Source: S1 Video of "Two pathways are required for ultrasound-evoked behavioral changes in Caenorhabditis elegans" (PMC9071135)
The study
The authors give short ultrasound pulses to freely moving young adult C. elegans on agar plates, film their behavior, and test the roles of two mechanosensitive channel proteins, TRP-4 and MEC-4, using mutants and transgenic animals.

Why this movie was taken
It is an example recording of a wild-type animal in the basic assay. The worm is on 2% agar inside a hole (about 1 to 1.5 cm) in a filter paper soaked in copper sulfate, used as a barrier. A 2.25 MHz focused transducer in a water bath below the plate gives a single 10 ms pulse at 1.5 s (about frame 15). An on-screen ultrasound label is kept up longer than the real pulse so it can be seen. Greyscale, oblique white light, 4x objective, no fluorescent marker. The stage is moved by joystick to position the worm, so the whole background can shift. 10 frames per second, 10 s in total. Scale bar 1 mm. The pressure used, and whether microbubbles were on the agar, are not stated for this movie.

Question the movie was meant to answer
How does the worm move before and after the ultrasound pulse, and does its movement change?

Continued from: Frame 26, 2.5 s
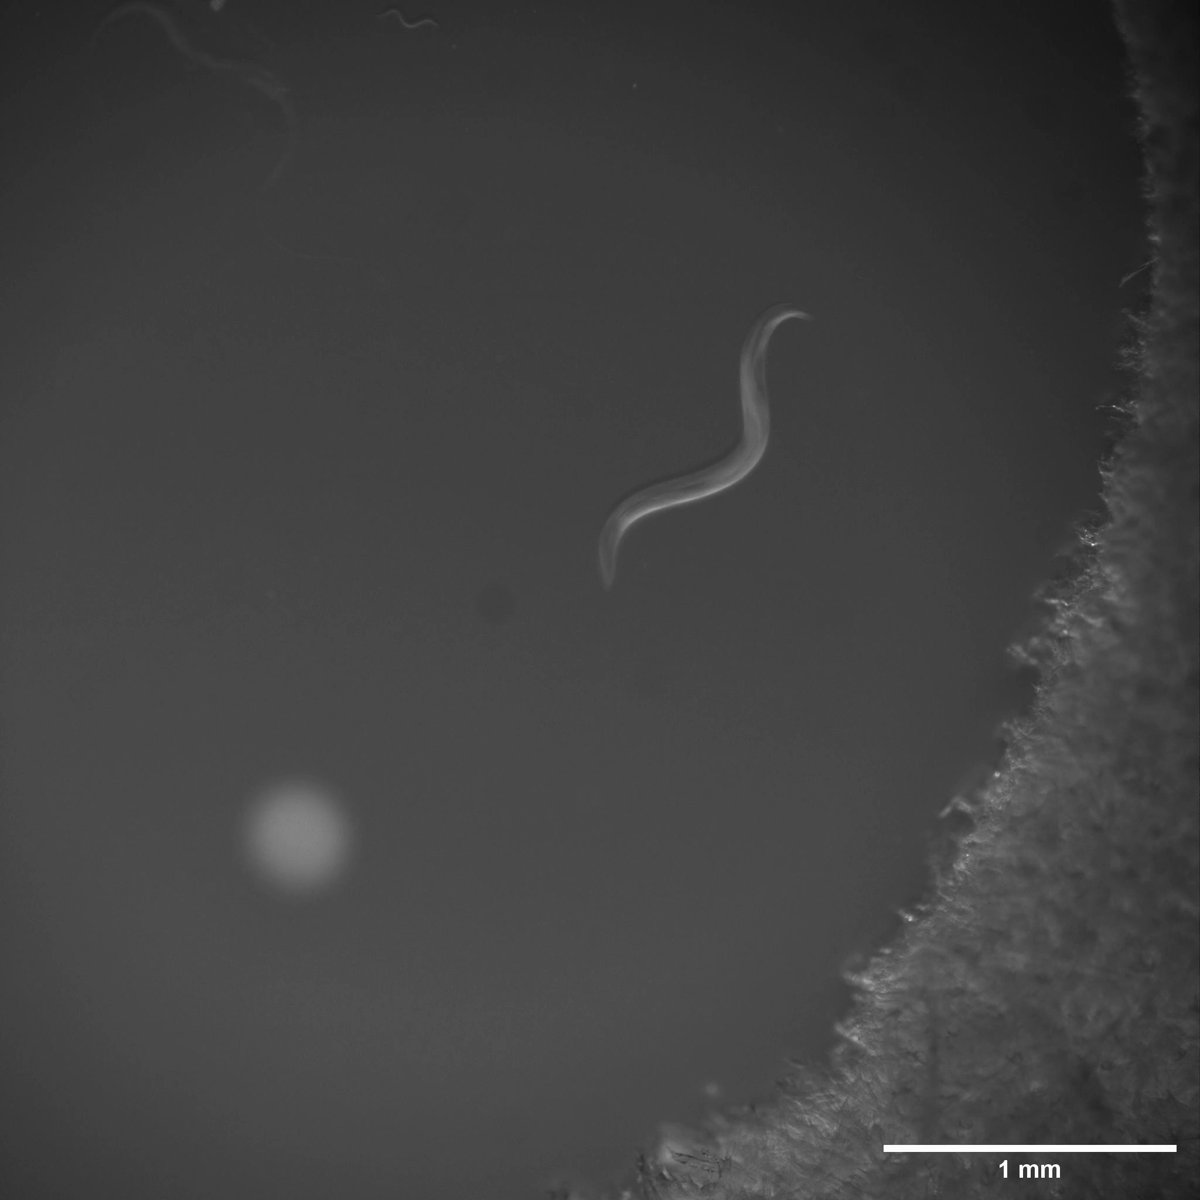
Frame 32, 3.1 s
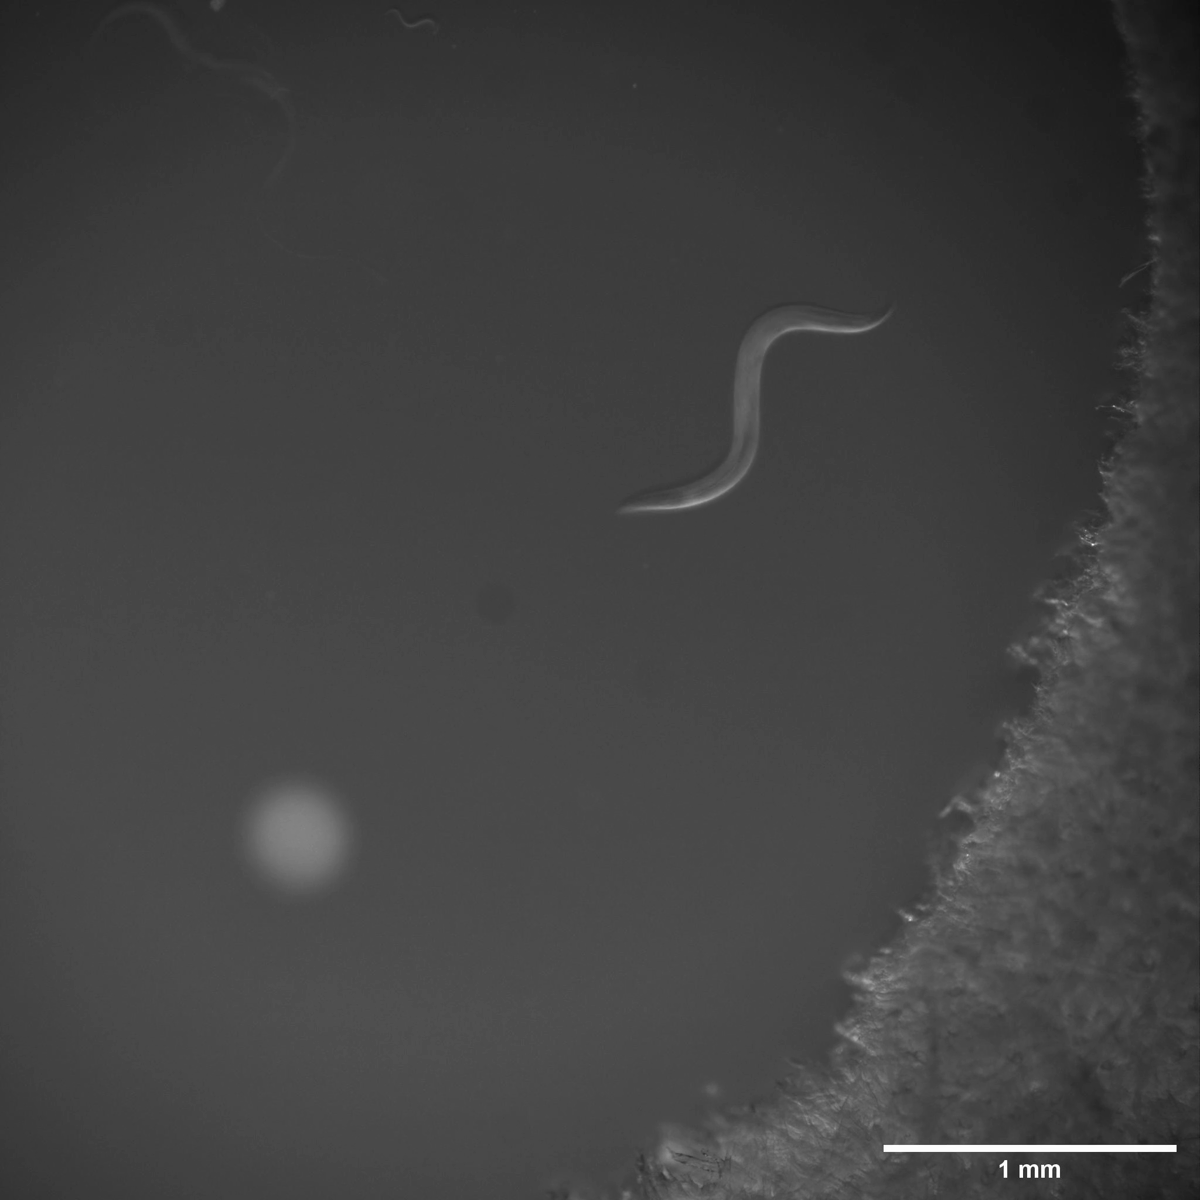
The worm is still reversing 1.6 s after the pulse and has begun another wave at the tail. Its body backs up about 0.24 mm in 0.6 s with the paper still, a steady 0.4 mm/s with no sign of slowing. The tail pushes out along the hook begun around 2.2 s, then from 3.0 s its tip flicks to the opposite side. With the first curl at about 1.6 s, this suggests a full wave about every 1.4 s.

Thicker body now fills the bend behind the tail, and the head-end bend runs out. The bends drift less than 0.1 mm on the agar, so most of this motion is efficient threading. Continued AVA and A-type activity would explain it. The head shows no rapid lateral swings in this interval; in other work, RIM releases tyramine during touch-evoked reversals, which suppresses them through the LGC-55 channel [PMC3614513].

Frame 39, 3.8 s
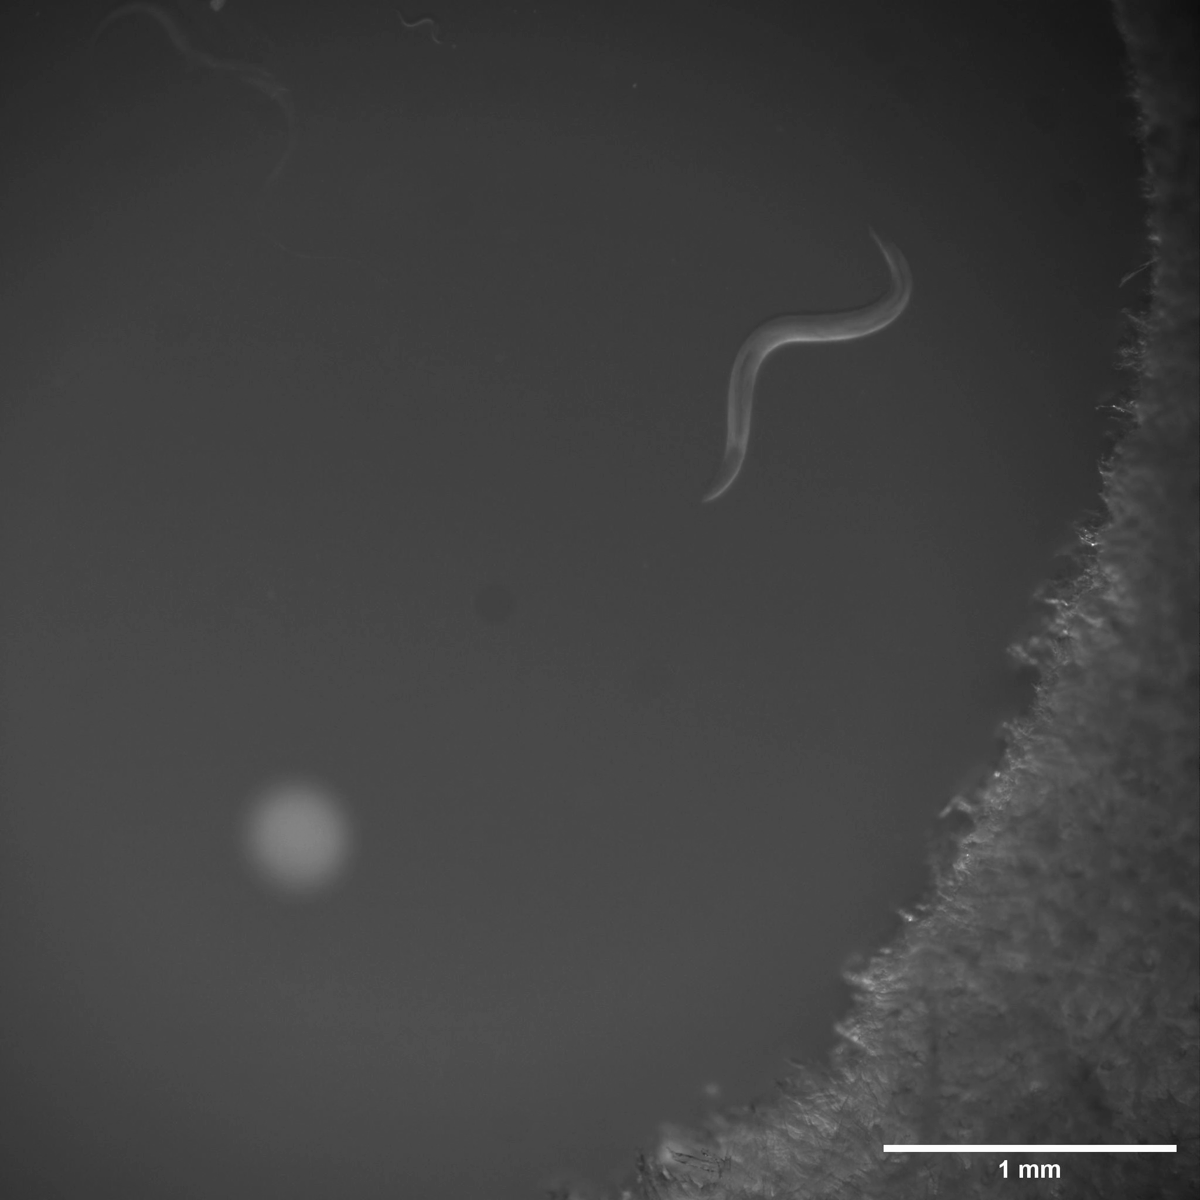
The worm is still reversing 2.3 s after the pulse and has now backed up about 0.95 mm, roughly two-thirds of its body length. It withdraws by a further 0.27 mm in 0.7 s, about 0.4 mm/s with the paper still, so the reversal drive shows no clear fading. In other work, long reversals often end in a sharp turn [PMC3614513], but none is visible yet.

The small tail flick begun at 3.0 s grows into a deep hook away from the paper, and thicker body follows into it. Muscle on the inner side is probably contracting under A-type motor neuron drive. The mid-body bend stays nearly fixed on the agar while the bend nearer the head runs out, so the wave still travels from tail to head.

The head tip curls slightly until about 3.4 s, then swings back by 3.6 s. Head movement is therefore not wholly silenced, although the departing body wave could itself bend this end.

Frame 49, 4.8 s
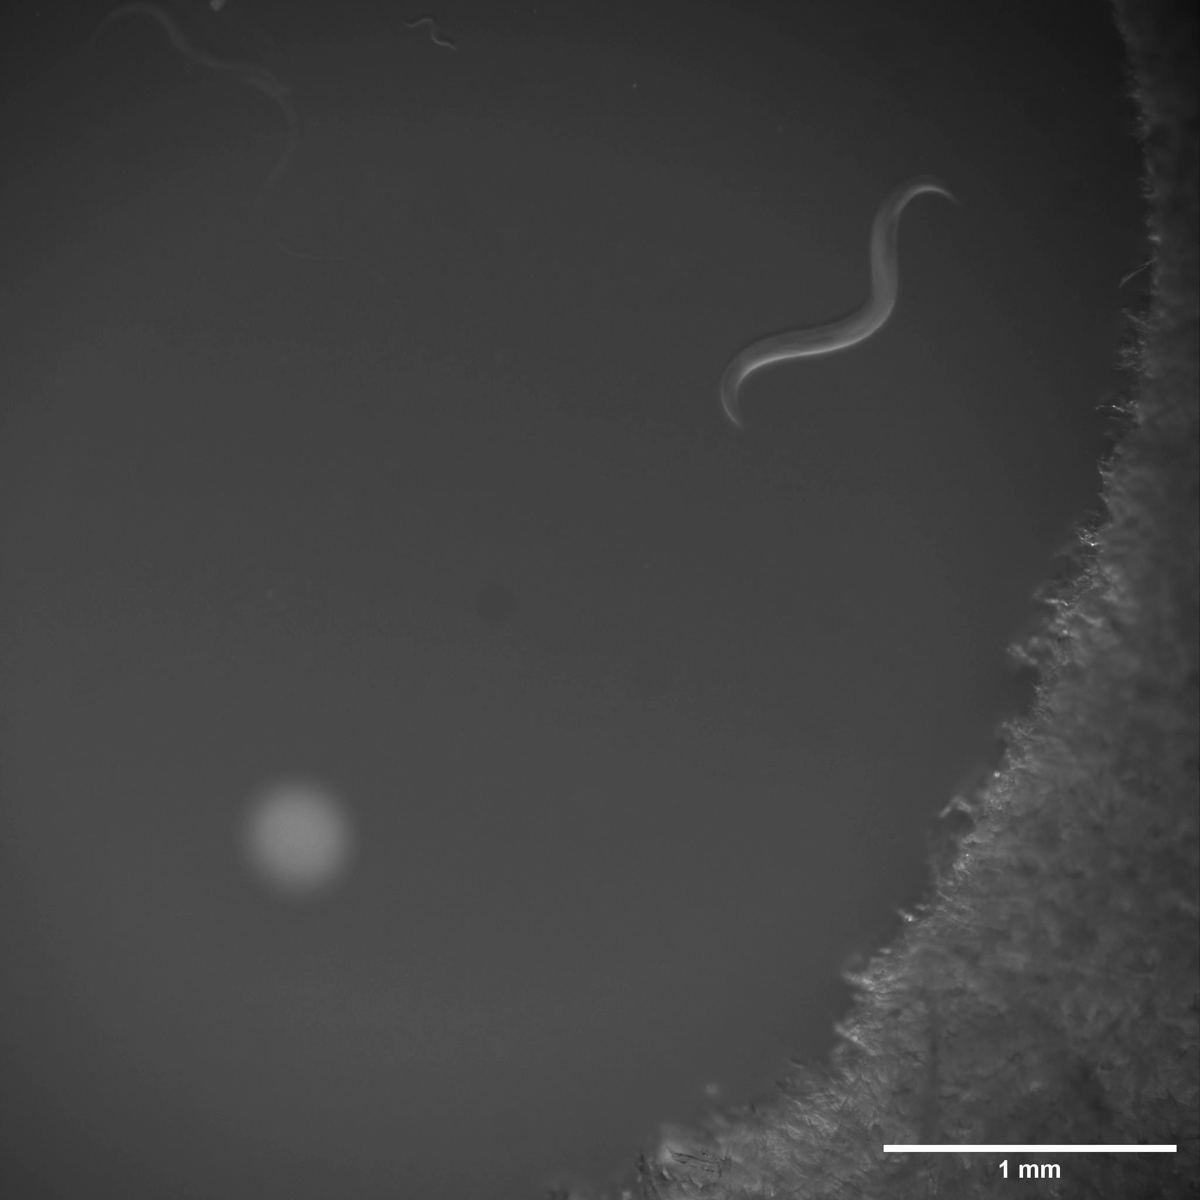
The worm is still in its reversal bout 3.3 s after the pulse, but the retreat has been interrupted by a brief halt. It slows from 3.8 s and is nearly motionless from about 3.9 to 4.2 s, with the same trunk posture held. It then starts backward again and withdraws about 0.2 mm from 4.3 to 4.8 s, back at 0.4 mm/s with the paper still. The tail's hook unbends and by 4.5 s curls toward the paper, so A-type motor neurons are probably starting the next half-wave. The trunk bends again run headward, so forward crawling has not resumed.

During the halt the head moves by itself. Its tip hooks sharply toward the paper by 4.1 s, partly relaxes, and curls again by 4.5 s. Perhaps AVA and RIM drive dipped for a moment, stopping the trunk and releasing the head, though the departing wave also bends this end.

The swinging end looks blunt, with an internal boundary about 0.2 mm back, probably the pharynx-intestine junction, as expected of a head. The small wavy form has also moved, so it probably is a larva.

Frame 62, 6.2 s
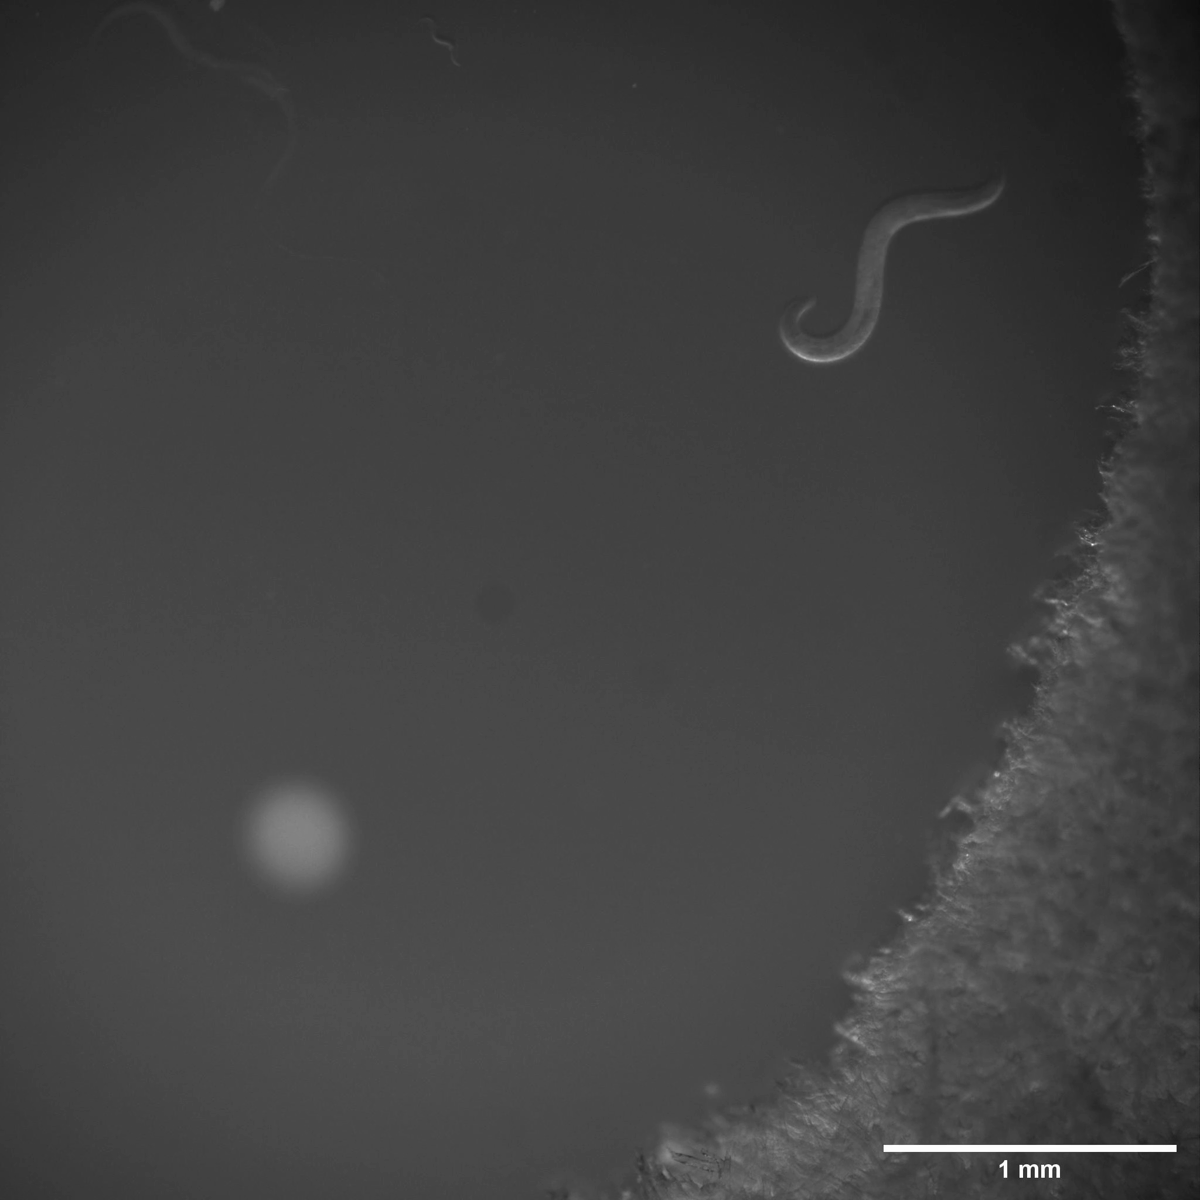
The worm's reversal has ended and it has been almost stationary for nearly a second, while its head builds a deep bend, probably the start of an omega turn. It backs up another 0.15 mm from 4.8 to 5.3 s, slowing from 0.44 mm/s to a stop, with the paper still. It has then retreated about 1.4 mm in all, about one body length. From 5.3 to 6.2 s the trunk slides back and forth by no more than a few hundredths of a millimetre, although the tail tip flicks into another half-wave around 5.6 s. A-type drive has probably fallen away, without forward drive yet taking over.

The head uncurls by about 5.2 s, then from 5.3 s bends the other way until it points back toward the body. It deepens while the trunk is not travelling, and the curl becomes much tighter than the other bends, so it is probably added head and neck contraction rather than only a body wave arriving from the rear. In other work, RIV and SMD help produce such turns, ventrally after anterior touch [PMC3614513]; this worm's ventral side cannot be identified. The head has not crossed the body and forward crawling has not resumed, so the turn is unfinished.

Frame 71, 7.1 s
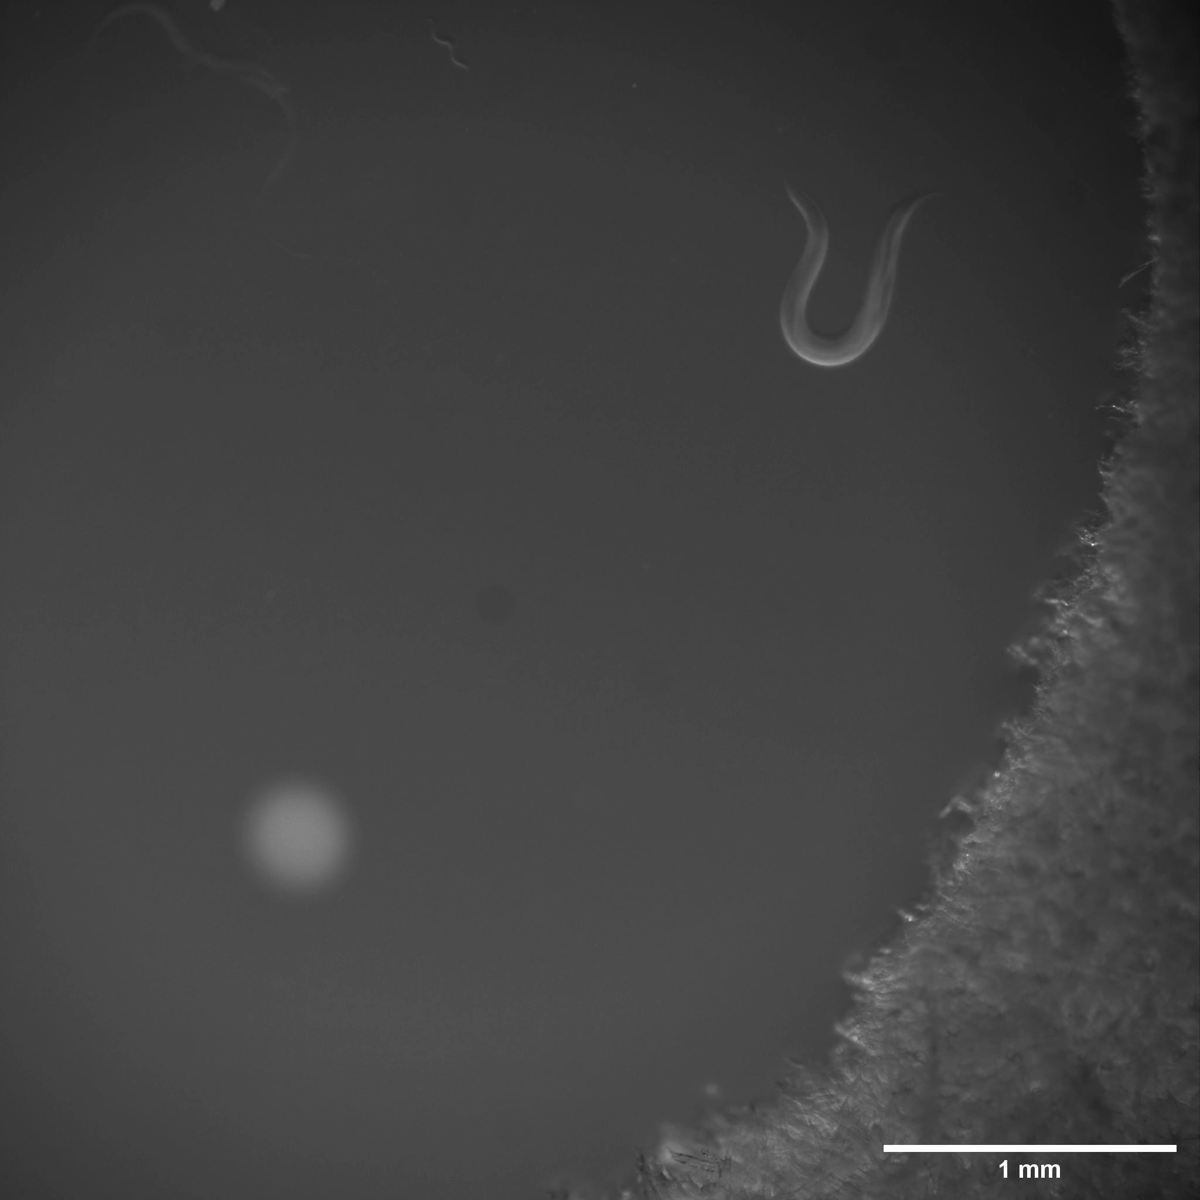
The worm is crawling forward again in a new direction, about 5 s after the pulse. It leaves its standstill at about 6.2-6.3 s as the head pushes out of its curl, and reaches 0.4-0.5 mm/s by 6.4 s, at least as fast as before the pulse. By 7.1 s the body has slid forward about 0.36 mm, with the tail unbending first and then drawing in. The deep bend stays almost fixed on the agar as thicker body threads through it, so a neck bend at 6.2 s has become a mid-body bend by 7.1 s. The head starts the opposite bend from about 6.6 s, so waves again travel from head to tail.

Probably AVB and B-type drive has resumed after the lapse of AVA and A-type drive. The deep bend turns the front of the worm by roughly 140-180° relative to its trunk. The head comes within about 0.2 mm of the body but never touches or crosses it, so this is an open, U-shaped turn. It still qualifies as an omega turn where that is defined as a turn of more than 90° after a long reversal [PMC3614513]. Reversal followed by reorientation matches an escape sequence, though spontaneous reversals can end this way too.

